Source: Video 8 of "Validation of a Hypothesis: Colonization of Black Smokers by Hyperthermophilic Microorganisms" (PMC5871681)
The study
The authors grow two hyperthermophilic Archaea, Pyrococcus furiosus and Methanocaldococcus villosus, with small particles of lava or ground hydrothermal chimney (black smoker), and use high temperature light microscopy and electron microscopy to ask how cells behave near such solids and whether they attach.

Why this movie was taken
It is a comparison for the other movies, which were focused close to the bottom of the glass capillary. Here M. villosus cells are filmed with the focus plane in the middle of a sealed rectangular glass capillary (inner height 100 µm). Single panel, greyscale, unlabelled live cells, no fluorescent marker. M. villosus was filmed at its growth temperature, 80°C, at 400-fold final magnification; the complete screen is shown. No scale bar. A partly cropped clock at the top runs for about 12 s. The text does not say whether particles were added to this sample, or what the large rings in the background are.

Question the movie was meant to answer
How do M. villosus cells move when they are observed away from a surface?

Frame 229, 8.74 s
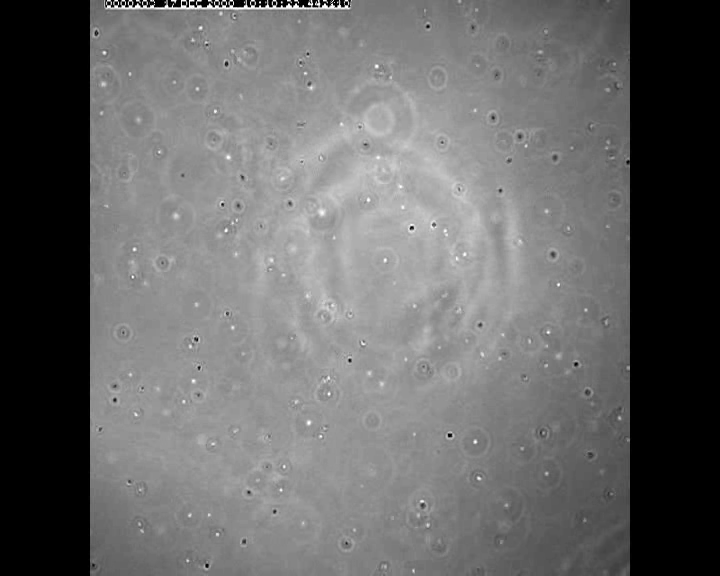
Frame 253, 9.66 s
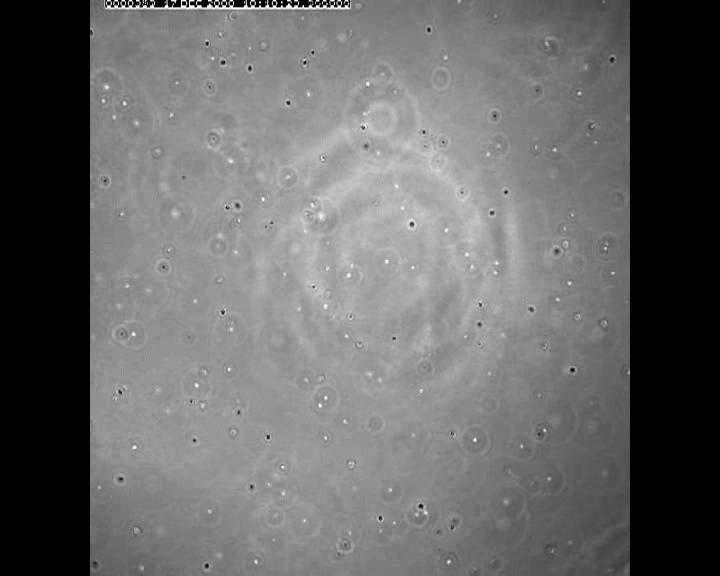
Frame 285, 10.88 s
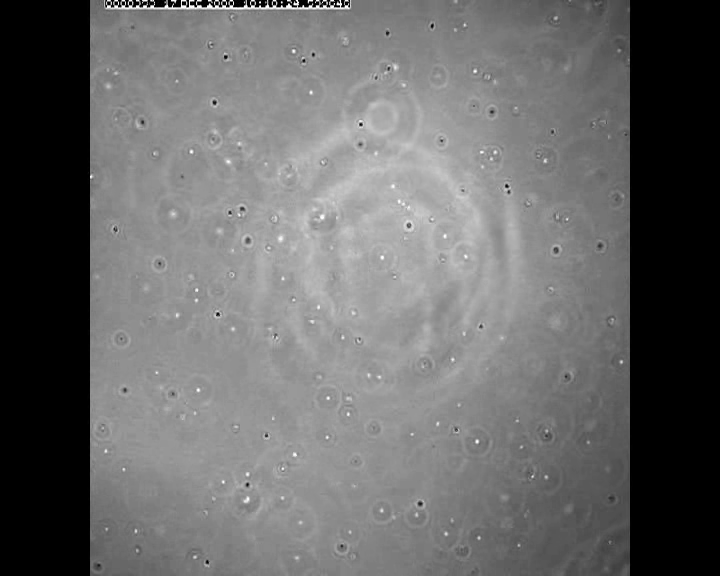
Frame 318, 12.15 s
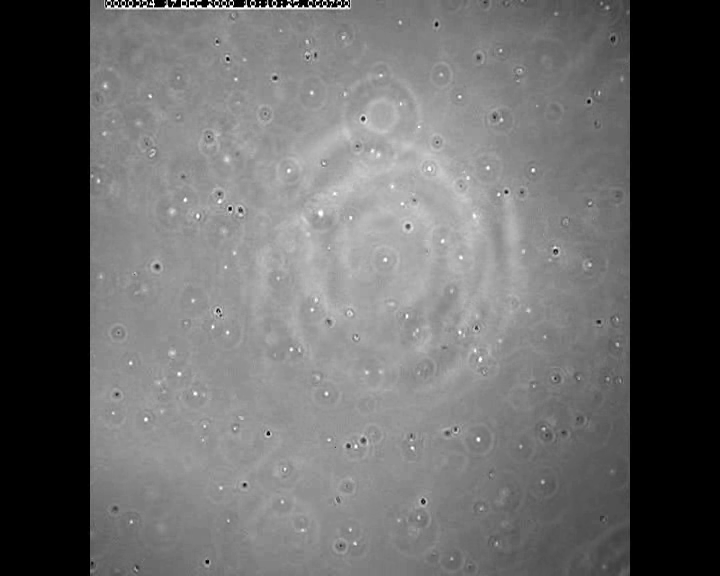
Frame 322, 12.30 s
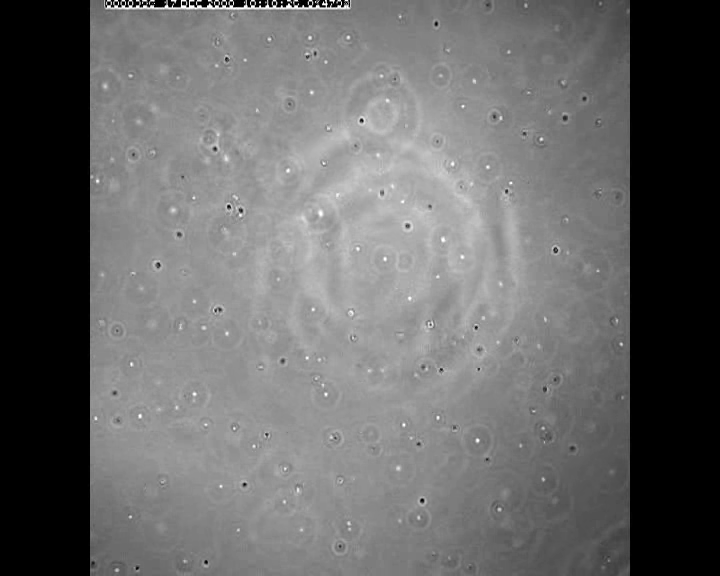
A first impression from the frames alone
A slow cell advances steadily, apparently faster and faster, onto a nearly stationary ringed cell for almost 3 s. From about 9.5 s a greyish ringed spot sharpens to dark and then moves in sampled views almost always the same way, straight toward the ringed slow cell. It covers roughly ten spot widths. Its advance looks slow until about 10.15 s, clearly faster by 10.9 to 11.6 s, and faster again before it overlaps the ringed cell at about 12.15 s and perhaps emerges beyond it at 12.30 s. Diffusion should not give such a one-sided, quickening approach. Possible causes are a swimmer gradually regaining archaellar thrust, hydrodynamic attraction, or pulling along an invisible filament. Archaella are not known to retract, so the last is speculative. The two cells differ in focus, so a pass at another depth is the plain alternative. Identity near the end is uncertain because other dark cells enter at about 11.9 s.

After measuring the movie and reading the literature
A slow swimmer drifts across a slower neighbour
One heat-loving microbe moved slowly but steadily, and with unevenly growing speed, until it overlapped a nearly still cell, but about eleven other slow cells in the film travel similarly with various headings and none of them ended at a neighbour, so this looks like weak swimming and a chance crossing rather than attraction or pulling.

What cannot be tested comes first. The film gives no depth scale, so true speed, contact and thrust are unknown, and no filaments are visible.

What is seen: one dark cell can be followed from frame 246 to 321. It covers 47 px almost straight, and its distance to the ringed cell falls from 55 to 9 px. None of 13 five-frame steps goes backward. Diffusion of neighbouring slow cells, about 5 px in the same time, cannot do this, and the image does not drift. Its speed about doubles, unevenly. That rise is fragile: p=0.0008 in a chosen window, 0.021 over the whole track, 0.27 after allowing for 13 tracks. The dark spot beyond the ringed cell in the last frame is another cell.

What it means is more ordinary. Twelve other tracks, probably eleven cells or fewer, move straight and slowly with mixed headings, and slow spots as a whole have no mean velocity. So no common current carries them. The followed track is the only 1 of 13 that ends at a genuine slow neighbour. The same path placed at random would end that close to a slow spot one time in ten, so one meeting in a dozen is what chance gives. The course also turned: an earlier bright spot with continuous position moved sideways, and the first heading misses the ringed cell by 34 degrees.

Some results go against this reading. Only 5 of the 12 others are faster in their second half, so quickening is not the habit of this class. Two do quicken at p<0.05, far from any neighbour (53 and 28 px), yet each has a slow spot ahead of it, one almost exactly on course. Weak attraction is thus disfavoured but not excluded. The ringed cell seemed to shift about 4 px away, within the noise of an unreliable measurement.

Depth offers a plain cause of apparent quickening, untested: the cell goes from bright to ringed to sharp dark to ringed, so it crosses the focal plane, and a course tilting into view looks faster.

Other movies help little. Straight slow tracks in Videos 2, 4 and 6 mostly share a heading, hence drift or flow; Video 3 has five with mixed headings.

The paper uses this film only as an example of rapid swimming; none of its three figures shows it. Slow persistent swimming is known in haloarchaea, and cell-cell contacts in this species. The 2012 swimming paper could not be opened. A real observation, probably an ordinary crossing.

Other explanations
1. Real rise in thrust, approach incidental: about 13%. For: p=0.021 or 0.0008 depending on window. Against: 0.27 after correction for 13 tracks; a tilting course projects the same way.
2. Hydrodynamic or other attraction to the ringed cell: about 7%. For: closing rate rises from 0.58/0.04 to 0.8-0.9 px/frame; both other quickening tracks have a slow spot somewhere ahead. Against: the rise begins about 40 px away; only 1 of 13 tracks reaches a neighbour, near the chance rate of 10%. The ringed cell's centre shifts about 4 px away in frames 302-314, within the -5.8 to +5.4 px range of 14-frame shifts on a centre track that is itself unreliable; ring overlap also biases it.
3. Pulling along a filament: about 1%. No filament is visible and the ringed cell is not seen to move toward the approacher, as a free partner should. The source paper raises a twitching-like pull, but for the final 1-3 s of adhesion to solids.
4. Flow, sedimentation or stage drift: about 4%. Against: drift <0.25 px, mixed headings, near-zero mean velocity. Shear at one depth is not fully excluded.
5. Pure diffusion or mixed identities: rejected.

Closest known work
Nearest opened: PMC7478972 (passages): haloarchaea swim at about 2 µm/s in persistent runs of 12-15 s with Brownian wobble, in 3D. Same: slow directed archaeal swimming. Differs: species; uniformly slow; no neighbour.
PMC12423643 (passages): Shewanella cells switch between fast and slow populations. Same: individual speed change. Differs: bacterium.
PMC3709152 (passages): M. villosus near 500 bodies/s, forms cell-cell contacts through its flagella. Same species; no slow approach in the passages read.
PMC3298134 (Herzog and Wirth 2012): not openable; whether it mentions slow cells in mid-fluid is unchecked.
Left as new: only that about a dozen slow, straight-moving M. villosus cells occur in one mid-capillary film labelled rapid mode.

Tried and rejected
Diffusion (far too small). Mixed identities. Image drift. Emergence past the ringed cell at frame 322 (different spot). A push on the ringed cell (not above noise of an unreliable track). My first neighbour list put five other tracks within 10 px of a spot; a check, which requires a spot present for 30 frames and drops co-moving duplicates, leaves none. My first statement that quickening needs no neighbour rested on one track and is narrowed after a check. Automatic fast-swimmer speed is weak: 6 linked tracks, median 8.7 px/frame. Two runs failed on indexing. The automatic back-track in a check wanders before about frame 198 and was not used.

